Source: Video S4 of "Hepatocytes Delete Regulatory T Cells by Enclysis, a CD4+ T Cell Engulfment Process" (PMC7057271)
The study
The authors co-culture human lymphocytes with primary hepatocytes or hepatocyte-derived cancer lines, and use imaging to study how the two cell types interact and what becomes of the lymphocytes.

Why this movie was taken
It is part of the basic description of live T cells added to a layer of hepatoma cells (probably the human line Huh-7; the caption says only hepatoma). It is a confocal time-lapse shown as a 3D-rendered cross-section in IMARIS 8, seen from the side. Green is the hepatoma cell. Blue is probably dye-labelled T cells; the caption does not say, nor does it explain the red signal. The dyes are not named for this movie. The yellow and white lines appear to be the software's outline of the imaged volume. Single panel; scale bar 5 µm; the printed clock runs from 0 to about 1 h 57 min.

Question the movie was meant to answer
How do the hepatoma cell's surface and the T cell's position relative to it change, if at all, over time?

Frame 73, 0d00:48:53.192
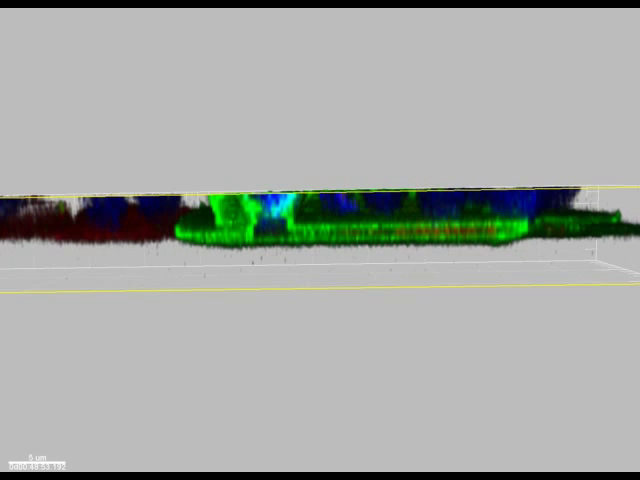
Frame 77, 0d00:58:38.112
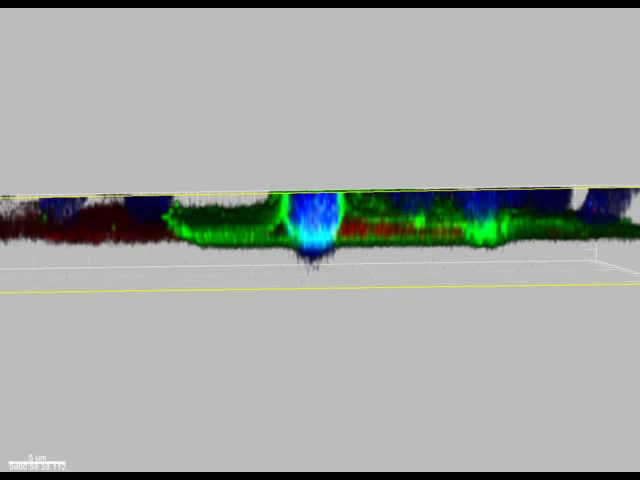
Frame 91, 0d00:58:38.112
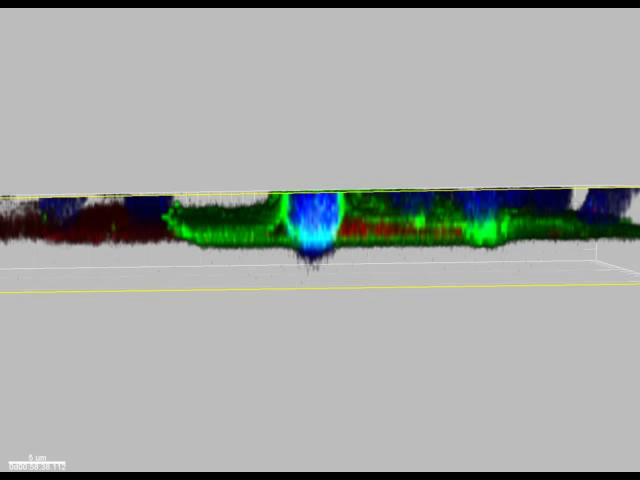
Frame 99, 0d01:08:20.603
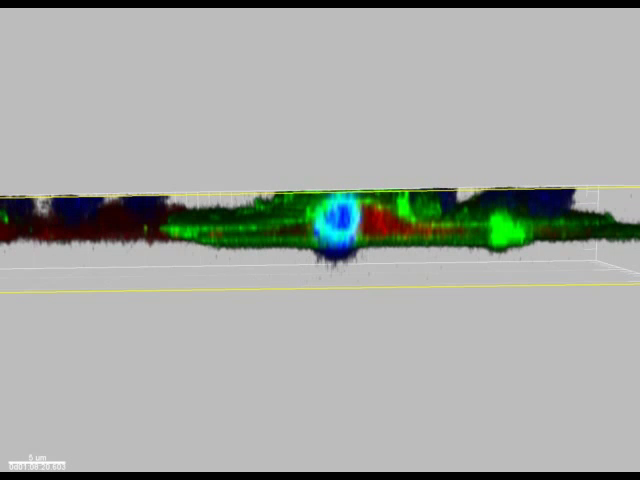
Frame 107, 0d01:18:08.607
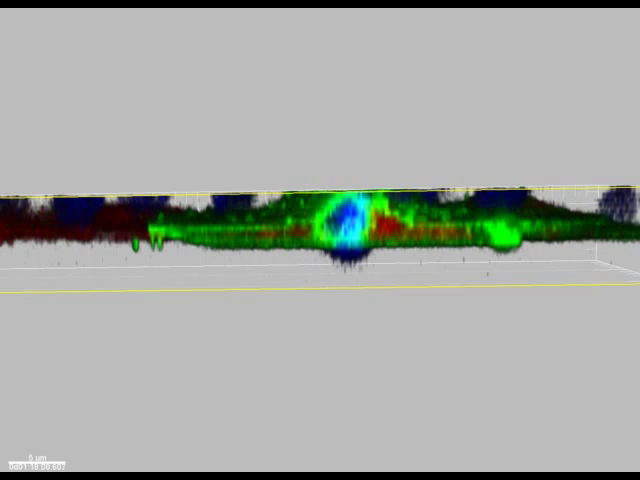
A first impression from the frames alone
Full depth is reached in one ten-minute step, but the roof closes about 40 minutes later. Seen: at 48 min the T cell is only walled in near the upper surface. At 58 min it spans the whole visible hepatoma thickness between two fitted rims. The notes' companion views show its top exposed until 1 h 28 min and covered from 1 h 37 min. Inference: entry has a fast sinking or cup-deepening step and a slow, separate closure step, possibly with different drivers (adhesion or T-cell force for depth, host membrane supply for closure). A long open-cup stage would leave the T cell able to escape. Known: uptake of live CD4+ T cells (enclysis) is described in this study's field, so the novelty is the separation in time. The imaged volume cuts off the top, so closure time is uncertain.

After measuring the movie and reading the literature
Sudden sinking of T cell is mostly sectioning
In the one T cell filmed, an apparent ten-minute drop deep into a liver cancer cell is mostly the cell moving sideways into a fixed viewing slice, because a second view puts it about that deep 20 to 40 minutes earlier; the opening above it then narrows over about 40 minutes, for a cause not tested here.

First, what could not be tested. No slice through the middle of the T cell exists at both 48 and 58 min, and the imaged volume cuts off its top, so neither the jump nor the closure can be measured directly. One check came out against my reading: the blue tail below the hepatoma base is near background at 39 and 48 min and strong at 58 min. Everything rests on one event.

The jump itself is there: at 48 min a dim patch near the top, at 58 min a bright column through the hepatoma cell. But the side view is a fixed slice through moving cells, and only 13 time points exist. The slice at 48 min already shows a pit reaching to about 1.3-2 µm above the base, so "only near the upper surface" is wrong.

Video S2 shows the same event with a z axis in µm. Its clock match was tested with base height (r=-0.96, best of ten offsets). The bright lower edge of the T cell lies 1.3-2.1 µm above the base at 3 of 3 points from 10 to 29 min, and 1.7-1.9 µm at 3 of 4 from 68 to 97 min. The readings at 39 and 88 min are shallower, probably edge cuts. At 48 and 58 min the cell is outside that plane. So the cell was about as deep well before the supposed step. One collared cell can be followed by eye throughout.

The top does change. Exposed blue in Video S1 is about 2000-2400 px to 58 min, 921 at 68, 1307 at 88 and 151 at 97 min. Focus drift, at most 0.5 µm in that time, does not explain it. The largest loss comes directly after 58 min, and both renderings widen again at 88 min, so this is not a long stable cup followed by late closure. A host lid, a rounding T cell, and one slipping below the top slice look alike here.

The paper already shows capture at 0.5 h, engulfment at 1 h and vesicle scission at 1.5 h (Fig. S1) and descent by 5, 30 and 60 min (Fig. 2A). Slow sinking apart from cup formation is known in macrophages (PMC7948798), and cavity formation without covering in entosis (PMC5624876). Adhesion, T-cell force and membrane supply are untested.

Verdict: the one-step depth is mainly a slicing effect (about 70%; a real 1-2 µm settling about 25%). Narrowing at the top slice is seen in 1 of 1 event and fits reported stages.

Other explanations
1. A true sinking of about 1-2 µm between 48 and 58 min, about 25%. For: the tail appears abruptly (test d). Against: same depth at 10-29 and 68-97 min in S2; cavity already deep at 48 min. It could only hold if the cell rose first; the shallow 39 min reading (z 9.8) allows that, but is probably an edge cut.
2. Different T cells at 48 and 58 min, under 5%. Against: one collared cell is followed by eye through 13 of 13 time points in S3 and 11 of 11 in S1.
3. Closure produced by focus drift over a ready-made roof: unlikely before 97 min. The largest drop (2355 to 921) comes with no base shift, and the opening widens at 88 min when drift should shrink it. It may add to the covered look from 107 min.
4. Rendering threshold: a partial cause. The IMARIS opening reopens twice (274 to 1176, 45 to 436), while the Zen version is smoother, so closure time is uncertain by at least one or two intervals.
5. Separate drivers for depth and closure: not tested by any movie here.

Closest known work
Nearest: PMC7057271 (opened; source). Same process, with captured, engulfed and scission stages at half-hour spacing (Fig. S1). Left as new: only a per-event hint that the cup is deep by 10-29 min while its top is still open at the top imaged slice.
PMC7948798 (opened, passages): macrophage CR3 mediates slow (10-25 min) sinking through a restricted orifice, while FcγR cups take 2-3 min; distinct mechanisms. Differs in cell, target and speed.
PMC5624876 (opened, passages): entosis in A431/MCF7; with nocodazole the invading cell still forms a cavity but the outer cell forms no flattened membrane over it; 4 of 13 inner cells later exited. Closest to separable depth and covering; differs in being homotypic.
PMC7247839 (opened, passages): review; ruffling, blebs and lamellipodia in enclysis; no depth-versus-closure timing found.
PMC8089374 (opened, passages): review; no entry stages found.
PMC4657048 (abstract only): transmigratory cups.

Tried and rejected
First base-edge measure was contaminated by the yellow frame line; redone. Focus drift as the cause of the closing top: at most 0.5 µm from 58 to 97 min, so dropped as the main cause. Blue under the base at 29 min as proof of early depth: only a faint trace, and absent at 39-48 min, which counts against me. Low-threshold blue edges in S2: scatter 2 µm or more. S2-to-clock match first made by eye, then tested.

